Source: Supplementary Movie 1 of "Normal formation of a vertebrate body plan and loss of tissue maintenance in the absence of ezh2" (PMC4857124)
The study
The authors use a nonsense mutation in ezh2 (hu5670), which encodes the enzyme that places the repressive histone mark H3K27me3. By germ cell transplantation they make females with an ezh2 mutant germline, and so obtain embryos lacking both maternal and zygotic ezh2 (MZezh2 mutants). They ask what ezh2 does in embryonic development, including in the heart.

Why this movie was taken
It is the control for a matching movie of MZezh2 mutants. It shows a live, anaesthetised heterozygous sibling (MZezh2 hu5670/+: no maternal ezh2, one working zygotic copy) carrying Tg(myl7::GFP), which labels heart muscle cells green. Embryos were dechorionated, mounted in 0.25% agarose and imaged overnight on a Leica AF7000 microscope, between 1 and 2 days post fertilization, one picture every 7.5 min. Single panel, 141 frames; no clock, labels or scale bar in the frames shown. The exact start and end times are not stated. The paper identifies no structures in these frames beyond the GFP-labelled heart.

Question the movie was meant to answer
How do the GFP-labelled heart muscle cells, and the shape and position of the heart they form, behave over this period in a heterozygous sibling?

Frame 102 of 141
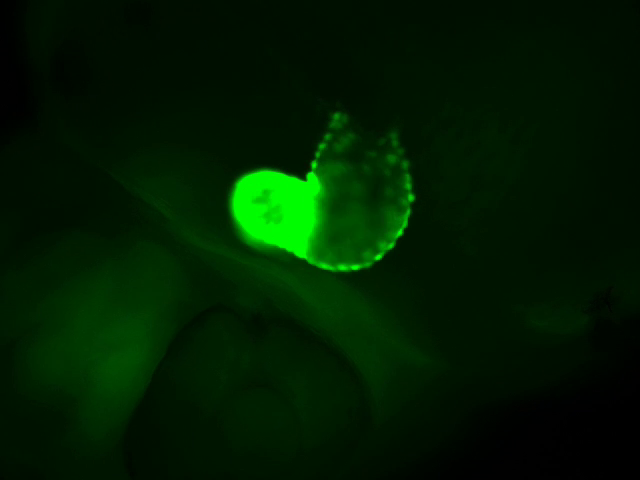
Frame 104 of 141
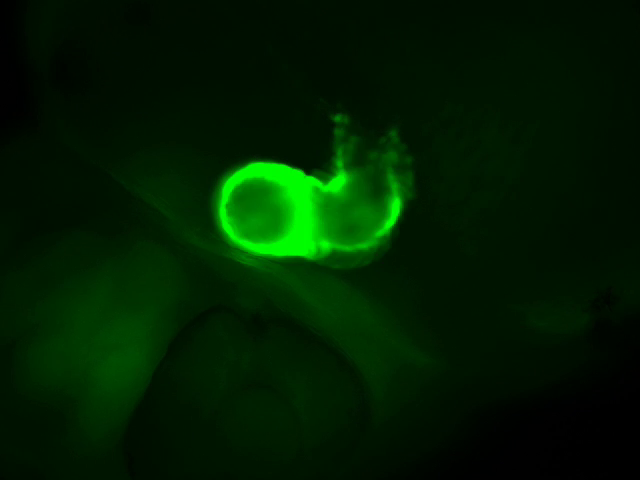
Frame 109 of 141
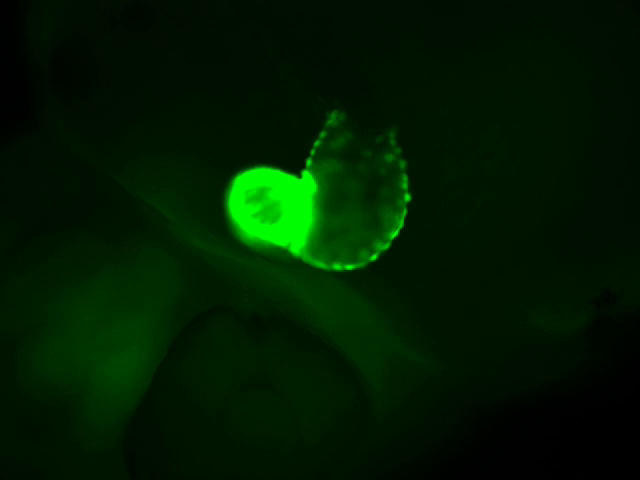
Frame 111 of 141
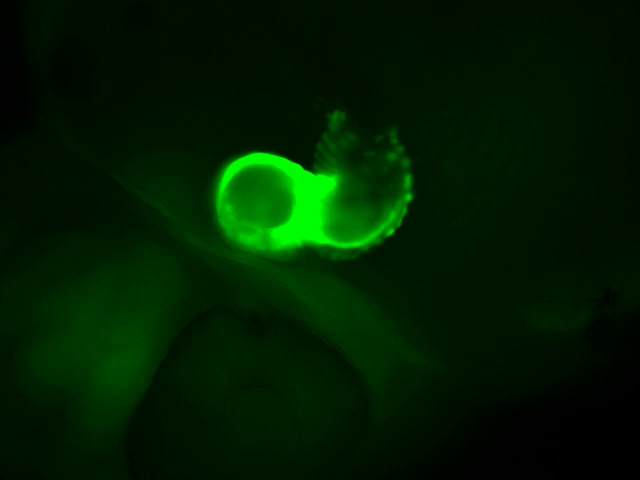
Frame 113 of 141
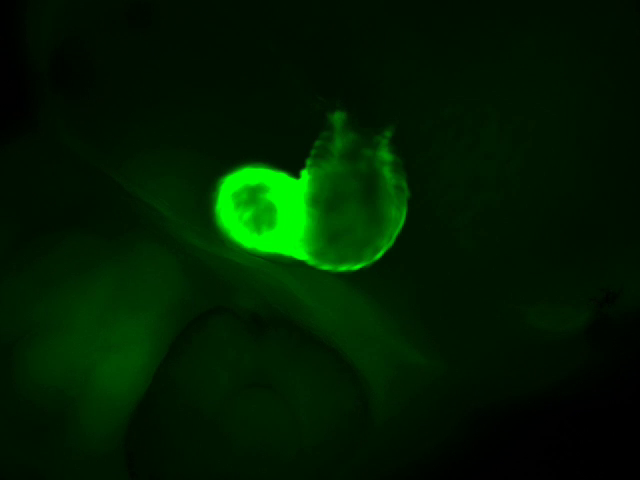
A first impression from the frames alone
The inner-curve atrial wall swings open late, after staying almost constant for most of the movie. In matched squeezed-ventricle, full-atrium views, the row of atrial cells from knob to inflow tip keeps nearly the same tilt in frames 17, 19, 91, 100 and 102, roughly 20 degrees from the picture's vertical by eye. It leans clearly more in 121, and by 132, 137 and 141 the tilt is roughly 35 degrees. The eye does not rotate. This corrects the summary's statement that frames 19, 102 and 141 share the same bend. The junction seems to move away from the atrium toward the ventricle's far end while the inflow tip stays behind, so the row leans over and may lengthen. This overlaps with the reported late ballooning, so the final hours may be a distinct remodelling step and not steady drift. Looping, atrial ballooning beside the junction, or rotation of the heart out of plane could each produce it.

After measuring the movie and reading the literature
Late atrial wall tilt: half is whole-heart turning
In one overnight movie of a single zebrafish embryo's beating heart, one wall of the atrium leans over slowly from early on and faster in the last hours, and about half of that late extra lean is the whole heart turning in the picture while its inflow end lags behind.

What cannot be tested comes first: this is one embryo seen in one projection. I cannot separate turning in the picture plane from turning out of it, and no second sibling was filmed.

The heart beats throughout and is photographed every 7.5 minutes, so neighbouring frames show unrelated beat phases. I used 51 of 141 frames with a squeezed ventricle, full atrium and sharp cells.

The tilt is real. The line from the bright knob at the bend to the inflow tip leans 21° from vertical at the start and 33° at the end. It was not constant before frame 102: it rose about 5°, with an interval that excludes zero. It then rose faster, and a two-slope fit puts the change at frames 100-115. That break is clear only in the knob-to-tip line; the row of wall cells is fitted almost as well by one slope. The wall lengthens from 51 to 61 pixels before frame 102, then nearly stops. So the observation is half right: a late acceleration on top of an earlier drift.

Does the wall open, or does the heart turn? Late on, the ventricle's far end, the knob and the outer atrial wall all move left by 10-13 pixels, the inflow tip by about half of that. I registered the heart with the inner wall masked out; known test rotations were recovered. In all 51 frames, against two references, the body turns 3.4-4.1° between frames 67-109 and 123-141. That is about half of the 7.7° gained by the knob-to-tip line. The other half, 3.6-4.3°, remains relative to the body and speaks against pure turning. The wall-cell row shows no clear change against the body over that interval, but gains 2-3° if only the four frames 92-109 serve as baseline. A lagging inflow tip would explain the difference between the two measures; a small local opening is not excluded. The eye turns only about 0.4° in the late window, so the mount did not slip.

The best reading is that the whole heart shifts and turns during looping while its inflow end lags. Joint movement is seen; looping as cause is inferred. The mutant movie cannot test it, because its heart is an unlooped sac.

The paper says siblings start looping at 1.5 days and shows stills, but plots no angle. Published 3D work already describes heart repositioning, chamber rotation and early elongation at these ages. Gated 3D stacks of several siblings over these last hours would settle it.

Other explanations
Local opening or ballooning of the inner wall, as a distinct late step: about 20%. For: the knob-to-tip line gains about 4° relative to the body; hinge at frames 100-115. Against: wall row needs no hinge, shows no clear gain against the 67-109 or 44-91 baselines, and the wall has stopped lengthening.
Out-of-plane rotation of heart or view: about 17%. For: one projection only; published looping is three-dimensional. Against: inner and outer beads both stay sharp. Not testable here, and may be part of the favoured explanation.
Beat-phase aliasing: about 2%. The trend survives matched selection.
Mount slip or field rotation: about 1%. The eye turns about 0.4° late.

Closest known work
Nearest: PMC8354640 (passages opened). Live tracking of zebrafish looping 28-38 hpf; the heart changes position in the embryo and chambers rotate oppositely around the AV canal; looping and ballooning complete about 55 hpf. Same: heart repositioning and chamber rotation at this stage. Differs: 3D cell tracks; no inner-wall tilt or late acceleration in the passages read.
PMC11778784 (passages opened): 3D morphometry at stages from 34 to 74 hpf; the ventricle pivots while the atrium stays static; looped length rises 34-50 hpf. Differs: population snapshots.
PMC8752364 (passages opened): regional matrix, atrial outer-curve length, looping ratio; no tilt time course.
PMC5986786 and PMC13106787: search results only, not opened.
Left as new: only the continuous angle record, with a possible acceleration, in one embryo.

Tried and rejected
First tip detector clipped its search window; replaced by tracking near interpolated positions. Frames with wall-fit residual above 1.5 px were excluded. A check gave no output. First whole-heart registration included the wall and returned repeated suspect optima; repeated with the wall masked and known-rotation controls on 24 frames, then on all 51 with two references. The 24-frame result suggested that the whole heart's turn explained nearly all the late tilt; the 51-frame test with the knob-to-tip line lowered that to about half. Lower atrial edge and mutant axis were unstable.

